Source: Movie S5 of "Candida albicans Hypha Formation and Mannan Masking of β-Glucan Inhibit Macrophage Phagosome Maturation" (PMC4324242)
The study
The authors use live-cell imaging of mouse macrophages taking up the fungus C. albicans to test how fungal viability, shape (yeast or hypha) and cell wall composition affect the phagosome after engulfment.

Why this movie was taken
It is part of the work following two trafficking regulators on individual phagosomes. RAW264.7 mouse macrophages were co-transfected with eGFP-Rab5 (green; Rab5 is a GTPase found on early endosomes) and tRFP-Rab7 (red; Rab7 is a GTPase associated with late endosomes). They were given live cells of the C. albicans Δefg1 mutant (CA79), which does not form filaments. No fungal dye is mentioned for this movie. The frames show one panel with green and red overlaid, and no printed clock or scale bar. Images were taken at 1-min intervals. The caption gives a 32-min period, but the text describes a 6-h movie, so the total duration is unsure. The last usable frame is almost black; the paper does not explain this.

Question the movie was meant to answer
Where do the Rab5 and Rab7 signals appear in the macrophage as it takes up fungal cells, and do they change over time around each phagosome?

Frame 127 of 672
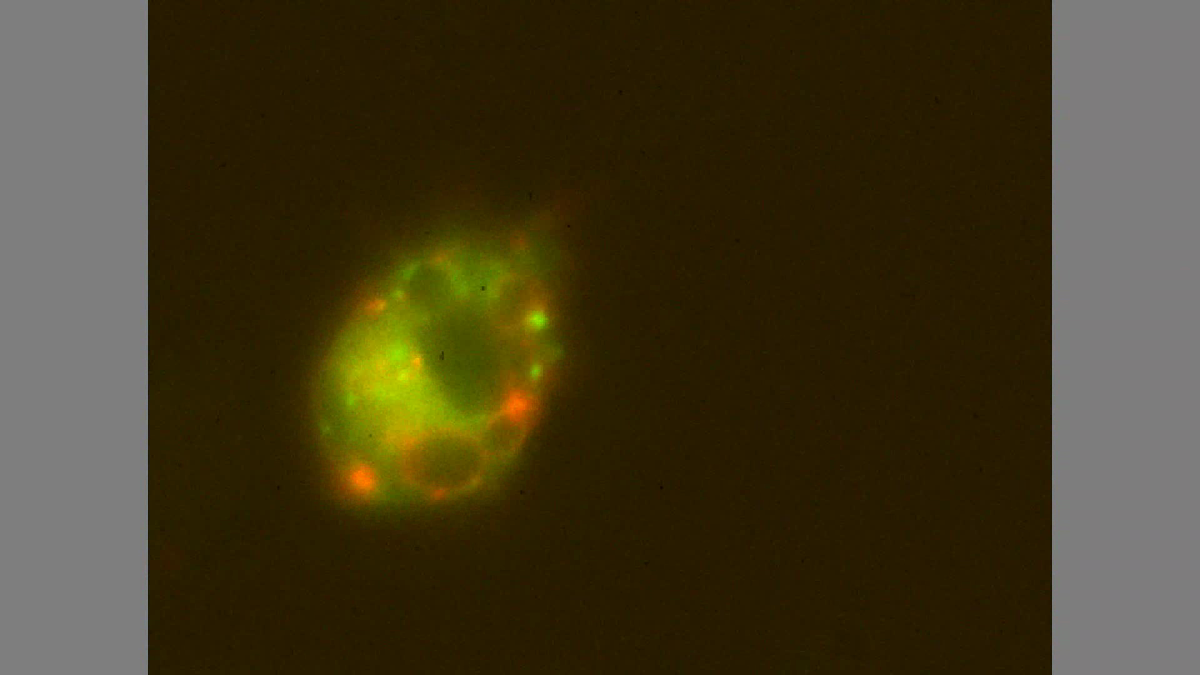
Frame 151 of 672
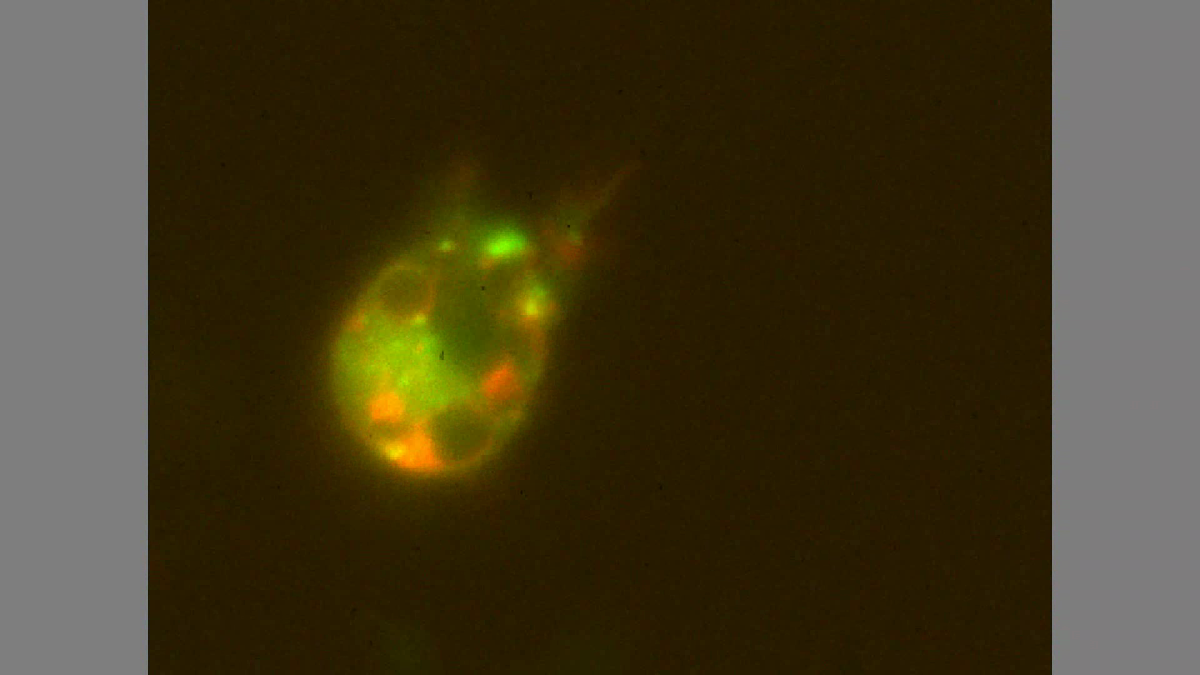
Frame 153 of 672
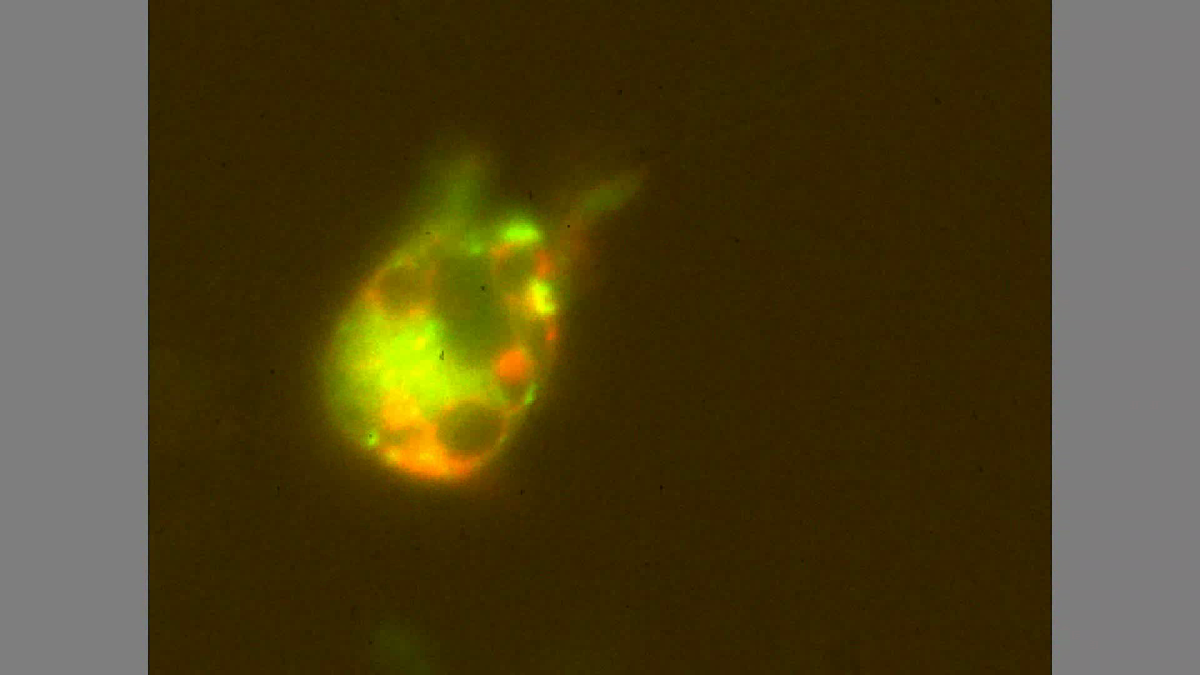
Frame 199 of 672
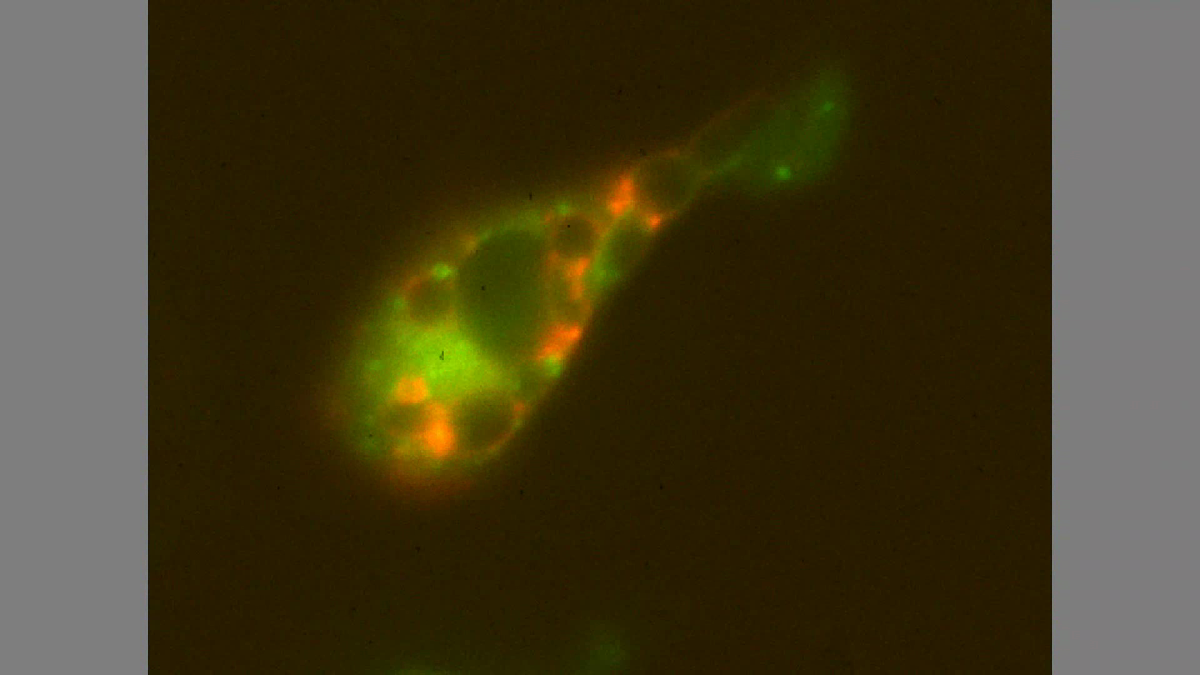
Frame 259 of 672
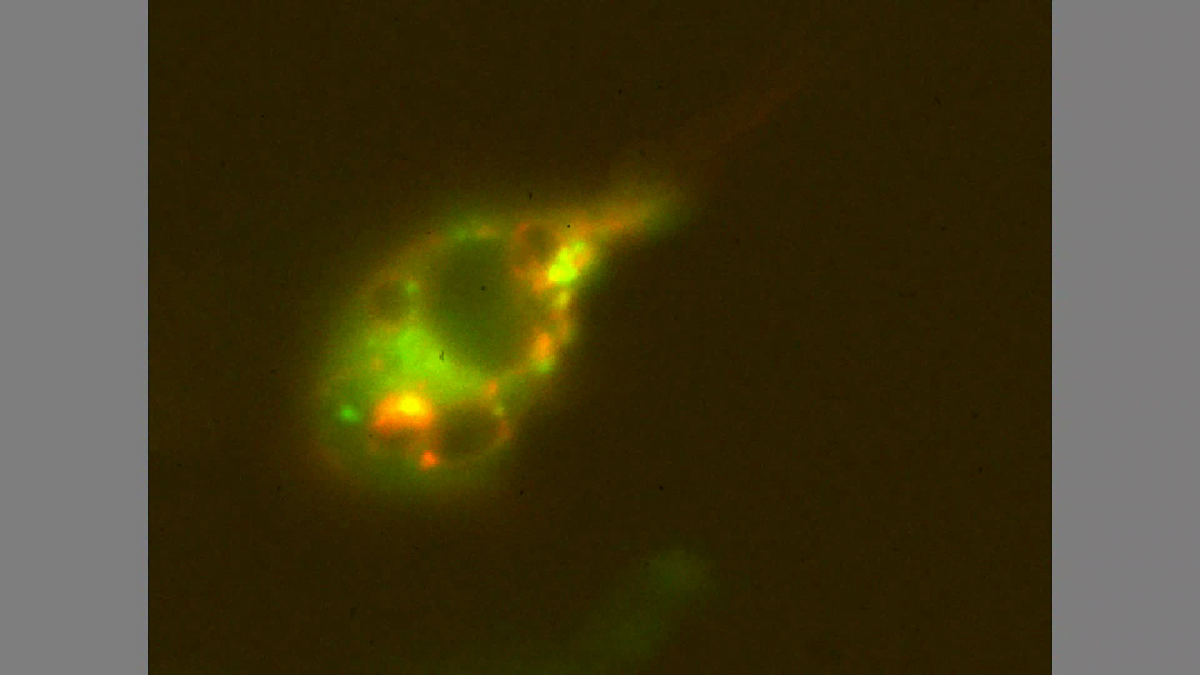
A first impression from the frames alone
Rab5 endosomes cluster at the uptake pole before phagosome coating, and cluster again just before the blackout. Frames show Rab5 endosomes massing at the margin at 83-97 before the Rab5 ring on the two-lobed body (about 105-110). A bright Rab5 patch at 151-153 precedes the coated row (about 157-165), and Rab5 beads in the process at 357-371 precede the ring at 385. At 479 they crowd the process base again, just before the recording is lost. Rab5 phagosome coats are usually described as recruited around or after sealing. This order suggests early endosomes are staged at the site beforehand, as a membrane or Rab5 reservoir, or that ruffling and macropinocytosis at the pole feed the new phagosome. The staging idea is inference. A counterexample is the bright cluster at the process base at 259-289, which was not followed by a new bright ring, so the link may be permissive or coincidental.

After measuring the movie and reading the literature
Early-endosome clusters sometimes precede a new phagosome's coat
In one macrophage eating several yeast cells, bright early endosomes gathered near the uptake site before three of four clearly seen new phagosomes lit up, but the timing is not beyond chance in the early part of the movie, and similar clusters also formed with no new phagosome beside them.

A macrophage that swallows a yeast cell coats the new compartment with Rab5, mostly by fusing early endosomes to it. The first reader thought such endosomes gather at the uptake site beforehand, as if staged there.

The test that matters came out against a rule. For the first three rings, pre-ring cluster signal was no higher than chance timing allows (p=0.26; 0.19-0.35 over 12 settings). The later p=0.04 rests on two rings in one burst. Contact time, endosome identity and other cells cannot be tested: there is one Rab5 movie, one cell and no bright-field in it.

What is seen: clusters preceded 3 of 4 clear rings. Normalised spot signal at the pole was 114 before the ring at 105 and 156 before that at 157, against 13 at the start; in the process it rose from 160 to 752 before the ring near 383-385. The ring at 55-57 had none. Red rose as much as green before 157, and green in the cell body also rose before 383, so part may be focus or general traffic. Of four complete clusters found without using ring times, three contained a bright ring and one, 233-299, did not.

The published figure weakens staging further. At 01:21 the brightest Rab5 patches are at the top of the cell and the new Rab5 phagosome at the bottom; at 01:42 patches persist at the top without a ring. At 02:47, near frame 93, a yeast already lies beside the process during the cluster, so the cluster leads the coat but not clearly the contact.

At 105-107 and 155-157, marginal signal falls as signal further out rises; no other early step of 68 shows such a pair. But those steps contain the ring by choice, and summed signal fell from 322 to 218 and from 178 to 84. Transfer is therefore possible, not shown.

The simplest account is that early endosomes come and go beneath an active margin and some nearby may join a new phagosome. The cause is untested. It resembles the source paper's early-endosome fusion, Rab5 arriving within minutes in RAW cells and on Candida phagosomes, and vesicles beside cups or phagosomes elsewhere. The source figure shows the clusters; I found no discussion in the passages retrieved.

The rise at 473-479 precedes only the end of the recording.

A useful test would follow labelled yeast and actin every few seconds in many cells, and bleach the marginal pool just before closure.

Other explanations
1. Staging ahead of contact as a reservoir. For: clusters lead rings B, C, D in 3 of 4 events. Against: ring A; cluster 233-299 without bright ring; top patches in Fig 3A/B; yeast already adjacent in Fig 3D; p=0.19-0.35. About 7%.

2. No link: clusters come and go and some precede rings by chance. For: the negative shift test, and total signal falling rather than moving at both hand-off steps. Against: D at the 92nd-99th percentile; both steps are the only ones of 68 with paired loss and gain, though selected by the ring itself. About 22%.

3. Focus, exposure or display scaling. For: brightness jumps, red-green correlation about 0.5 and red rising with green before C; body green also rising before D. Against: discrete spots, green-biased before B and D. About 8%.

4. The clusters are new macropinosomes or Rab5 on ruffles. Not testable without fluid or actin marker; overlaps with the best explanation. About 3% as a separate account.

5. Crowding as the process thins, for 239-273 only. Plausible, inferred.

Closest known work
Nearest: PMC3335809 (passages read): GFP-Rab5 in RAW264 cells taking up IgG-coated red cells, Rab5 on formed phagosomes peaking at 2-4 min, not at the plasma membrane before phagocytosis; cites dominant-negative Rab5 as not affecting phagocytic efficiency. Different target; no pre-coat clusters in what I read.
PMC4324242 (source; passages, Figs 3, 4): same movie; early-endosome fusion named as the Rab5 source.
PMC4363425 (passages): eGFP-Rab5 on C. albicans phagosomes as early as <1 min after uptake; no staging in those passages.
PMC10356898 (passages): late endosomes enriched at cups in RPE1 cells, EEA1 early endosomes nearby but not enriched; reviews VAMP3/Rab11 delivery. Same idea, other endosome and cell.
PMC13143211 (passages): in Dictyostelium, Rab7 vesicles and PI(3,5)P2 macropinosomes cluster round phagosomes before fusing; after engulfment, other markers.
PMC13155314, PMC12377716 (not opened, openings only).
Left as new: only the description, in one cell, of Rab5 clusters at the margin before 3 of 4 rings; not shown to exceed chance for A-C.

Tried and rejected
Angular sectors about the cell centroid were dominated by old phagosome walls and centroid shifts; replaced by fixed sites and pole regions. The first hand-off boxes overlapped, so it was repeated with non-overlapping regions: the paired step survived but the summed signal fell, so transfer was downgraded. 'Cluster before blackout' was rejected as a prelude: the black part is a static tail and no outcome is recorded. Movie S8 is actin only in another cell. My first draft called the pre-ring rise Rab5-biased; that holds before B and D but not C.

